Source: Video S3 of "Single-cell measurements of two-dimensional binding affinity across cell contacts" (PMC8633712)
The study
The authors measure how strongly a receptor and its ligand bind across a cell contact, cell by cell. Jurkat T cells (human) expressing the receptor rat CD48 T92A settle on a glass-supported lipid bilayer carrying its fluorescent ligand, rat CD2 (rCD2), anchored by a histidine tag. Ligand brightness and the contact area are measured for each cell.

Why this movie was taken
Contact area is found by thresholding bright areas, then manually correcting the outline for small, round, nonbinding regions inside the contact; this movie looks at those regions over time. It shows one such cell on a bilayer with 200 rCD2 molecules/µm². The only signal is rCD2 labelled with Alexa Fluor 647 (grey; brighter means more ligand), imaged by total internal reflection fluorescence. The cell itself is not labelled. Single panel, 3 min between images, 13 frames. Scale bar 8 µm. Time since the cell landed is not stated, and no imidazole (used elsewhere to lower ligand density) is mentioned for this movie.

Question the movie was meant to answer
What do the small, round, nonbinding regions inside the contact do over time, if anything?

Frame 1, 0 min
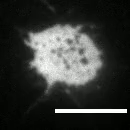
The Jurkat cell is holding on to the bilayer through CD48 T92A, which binds rCD2 across a narrow gap between the two membranes. Histidine-tagged rCD2 diffuses in the lipid and exchanges between free and bound states, so binding traps extra ligand under the cell. Brightness in the contact therefore reports free plus bound rCD2, while the dim surroundings report mostly free ligand. In other work the CD2–CD48 complex spans roughly 13–14 nm, a spacing that tends to exclude tall surface glycoproteins such as CD45.

Adhesion is already well established: rCD2 has accumulated over a contact about 8 µm across. The cell edge is ragged, and thin processes, probably filopodia or retraction fibres, also gather ligand where they touch the bilayer.

Within the contact, a dozen or so patches, mostly submicron, hold less rCD2, clustered toward the middle and one side; some are round, others elongated or joined. They remain brighter than the surrounding bilayer, though blur from neighbouring bound ligand could fill in such small spots. The membrane there may be held too far away to bind, perhaps by trapped glycocalyx or an inward fold; local receptor loss or a bilayer defect could look similar. Whether they persist, move or close will help separate these.

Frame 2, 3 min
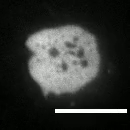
The nonbinding regions are coarsening and growing together: the contact holds fewer of them, and several are larger, rounder and more depleted of rCD2. Near the middle, a group of faint patches has given way to a single round region about 1.2 µm across, probably by merging, though 3 min between images hides the steps. The two strong regions on one side persist close to where they were. Such reshaping argues against fixed bilayer defects, at least for the central patches. Rim tension, the cost of bending membrane at each edge, could drive the rounding and merging. Pooling old pockets does not by itself explain why total depleted area rose from about 3.7 to 5.4 µm², so more membrane has probably lost contact.

Meanwhile the cell has spread by about 18% and withdrawn most thin processes, leaving one deep notch. rCD2 dimmed in the binding area, yet the total over the contact hardly changed. That fits a fixed pool of CD48 bonds diluted over more contact. In similar Jurkat cells bound CD2 barely rises above about 190 free molecules/µm² (PMC7859345), so receptor is limiting. Photobleaching could also contribute.

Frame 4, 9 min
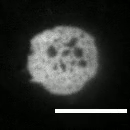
The nonbinding regions have grown overall since 3 min, but most of that gain came by 6 min and their total area has since levelled off near 6.5 µm². The large region near the middle reached about 1.4 µm² by 6 min and then held; the upper of the two strong regions on the opposite side kept widening. The largest are now about as dim as fully nonbinding pockets of that size should look, given light spreading from the bound ligand around them.

Merging continues in one spot: an elongated patch and a small one beside it linked into a bent chain by 6 min, then contracted into one oblong region. The chain also reached toward the small middle patch at 6 min, but by 9 min bound rCD2 separated them, so not every approach ends in fusion. Pooling alone would not add area, so further membrane probably lifted, perhaps as tall glycoproteins were squeezed out of the tight CD2–CD48 gap; pull by actin or membrane uptake is also possible.

The contact area is roughly unchanged while its edge remodels. The cell filled the deep notch by 6 min, leaving a dim spot at the rim, then partly reopened it, so no gap was sealed in as a new pocket.

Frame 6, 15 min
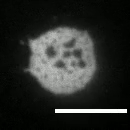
The nonbinding regions fuse again. Two narrow patches beneath the middle of the contact joined by 12 min into one broad patch of about 1 µm², somewhat more than their combined area before, and more depleted of rCD2 than either. By 15 min it had rounded slightly without losing area. Fusion that lowers rim length fits a line under tension, but the slow rounding suggests that something, perhaps cortical actin, resists it. The oblong region formed earlier also stays asymmetric. The large region near the middle and the total depleted area barely changed, giving little support for steady lifting of new membrane. On the far side, three neighbours now sit so close that the strips of bound rCD2 between them have dimmed to about 70% of the surrounding level; blur alone could do this to strips thinner than about 0.3 µm, so they may still be fully bound.

At the edge, the cell pushed out a small lobe by 12 min and had withdrawn it by 15 min. A concave margin now spans two pointed corners. One bears a thin process and the other a small detached rCD2 spot, probably retraction fibres held by CD48–rCD2 bonds, and the contact has shrunk by about 5%.

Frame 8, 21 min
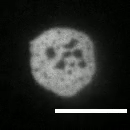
The nonbinding regions stay distinct but their rims keep moving: all the large ones persist close to earlier positions, and none has clearly fused. On the far side, the strip of bound rCD2 between the two lower neighbours is recovering, while the one between the middle patch and its large neighbour refilled at 18 min and has dimmed again. Proximity alone is therefore not enough to merge them within 6 min. CD48–rCD2 bonds in those strips probably hold the membranes together, and cortical actin may restrain the rims.

Rim tension is not the only influence on shape. The region beneath the middle became angular by 18 min and now extends toward the patch above it, which has itself lengthened. The strip between them is down to about 70% of the surrounding brightness; it may be an rCD2-poor bridge or a bound strip too thin to resolve. The oblong region has also lengthened rather than rounded. Active cortical forces or membrane fluctuations could do this. A small spot below the group, faint at 18 min, is distinct again, but every region looked shallower in that slightly soft image, so it need not have closed.

The cell refilled its concave margin by 18 min without visibly trapping a large new pocket there.

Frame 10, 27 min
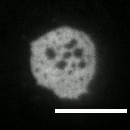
The nonbinding regions hold their number and approximate places, and one close approach has clearly reversed. The strip between the middle patch and its large far-side neighbour, dim at 21 min, returned to nearly full rCD2 brightness by 24 min as the two drew apart by about 0.15 µm. CD48–rCD2 bonds probably re-formed as the membranes came back together there, so a near contact need not lead to merging.

The region beneath the middle has pulled in its extension and is an oval again, but it still lies close to the patch above. The strip between them remains narrow and at about three quarters of the surrounding brightness, so whether it refilled cannot be told. The oblong region stays elongated, consistent with a pinned rim. A few faint small spots toward the periphery are clearer, though this is close to the noise.

The edge is far more active: the cell extended a pointed tip by 24 min, then a broad lobe flanked by concave margins. rCD2 fills the new contact without obvious pockets, so spreading does not necessarily trap them. Edge movement also leaves the interior regions largely undisturbed, suggesting that local membrane or cortical constraints hold them.

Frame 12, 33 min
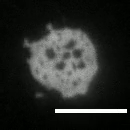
A small nonbinding patch on the far side has moved up against its rounder neighbour: their centres were about 1 µm apart at 27 min and 0.8 µm by 30 min, and stayed so at 33 min. At 30 min the strip between them was almost as dim as the small patch itself; at 33 min a thin strip of bound rCD2 is visible again. The larger regions otherwise persist without completed fusion. The region beneath the middle stretched toward the patch above at 30 min and was compact again by 33 min, though the strip between them is still narrow and somewhat dim. Rims thus fluctuate while bonds, and perhaps cortex, resist merging. Toward the lower periphery, a faint spot broadened by 30 min, then a more distinct one appeared nearby; drift and closure with reopening cannot be separated at 3 min intervals.

The cell, meanwhile, has sent out two short processes beyond its previous edge, making the margin between them concave. A separate rCD2 patch lies just outside the contact where none was visible at 30 min, so it is probably a process tip touching down and binding ligand, its connecting membrane being too high to bind, rather than a long-standing remnant.

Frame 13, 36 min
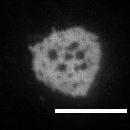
The nonbinding regions end the movie as a persistent set: every large one survives and none has visibly closed. The strip between the region beneath the middle and the patch above it, narrow and dim since 21 min, is now wide and fully bright with bound rCD2, so that long approach has ended in separation. On the far side, the small patch and its rounder neighbour have come no closer, but the strip between them is now nearly as dim as the small patch. This is the closest thing to a fusion since 12 min, yet a bound strip too thin to resolve could remain.

The upper regions have shifted together by about 0.2–0.3 µm with the contact, as one margin advanced and the opposite one withdrew. Some of this may be stage drift, but the lowest spots moved less sideways, so the array probably also deformed slightly with the cell. The two processes have shortened, and the isolated rCD2 patch has almost vanished, as expected if its bonds released and ligand diffused away.

Overall, early growth and fusion gave way to long-lived pockets with fluctuating rims, probably held by cell-side constraints. What fills them remains untested here.

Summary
The Jurkat cell adheres through CD48 T92A, which binds mobile rCD2 in the bilayer and concentrates it under the cell. Where binding fails, rCD2 stays low, probably because the membranes are too far apart; the largest regions are about as dim as wholly nonbinding pockets should look after blur. At 0 min the contact was about 8 µm across, with a ragged edge and about a dozen mostly small, rCD2-poor regions. By 3 min the cell had spread by about 18% with little change in total rCD2, as expected if a limited CD48 pool was diluted, and faint patches had given way to fewer, rounder ones. Depleted area rose from about 3.7 to 6.5 µm² by 6 min, then nearly levelled off. Two patches beneath the middle fused by 12 min. From 15 to 36 min the large regions persisted while their rims drew close and parted. Meanwhile the edge repeatedly advanced and retracted. The likely balance is between rim tension, which merges and rounds pockets, and CD48–rCD2 bonds plus cortical constraints, which keep them apart.

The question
The nonbinding regions are dynamic but long-lived. They first grow and coarsen: between 0 and 3 min several give way to fewer, larger ones, one chain contracts into an oblong region by 9 min, and two neighbours are fused at 12 min. The large ones then survive to 36 min, changing shape but neither closing nor leaving the contact. Small spots vary, partly with image sharpness. Neighbours approach and separate: the middle patch and its large far-side neighbour at 21–24 min, and the middle patch and the region beneath it between 21 and 36 min. A small far-side patch moves against its neighbour at 30 min and is nearly joined at 36 min.

The movie answers partly. Persistence and at least one fusion are clear, but the 3 min interval hides the steps, and strips thinner than about 0.3 µm cannot be told from open bridges. Four spreading cells in a companion movie also show dim spots inside their contacts, so the regions are not peculiar to this cell. With only ligand labelled, their cause stays open.

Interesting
First, regions come within a fraction of a micron and then part, with bound rCD2 filling the strip between. Bonds may re-form there faster than pockets can merge. I am fairly confident of the separation, less that a bridge ever opened or of the cause. Imaging every few seconds with interference reflection and higher resolution, across rCD2 densities, would test it.

Second, the large regions stay in the interior and keep their arrangement while the edge remodels, then shift largely together by 36 min. Cell-side anchoring is plausible, with moderate confidence because stage drift could contribute. Fiducial beads, labelled actin and acute latrunculin treatment would separate these.

Third, the regions may hold tall glycoproteins squeezed out of binding areas. CD45 is excluded from CD2–CD48 contacts in similar cells (PMC7859345), and early growth and fusion fit this, but so do membrane folds or lost receptor; confidence is low. Labelled CD45, CD48 and membrane, with glycocalyx trimming, would distinguish them. Bilayer lipid dye would check for defects.

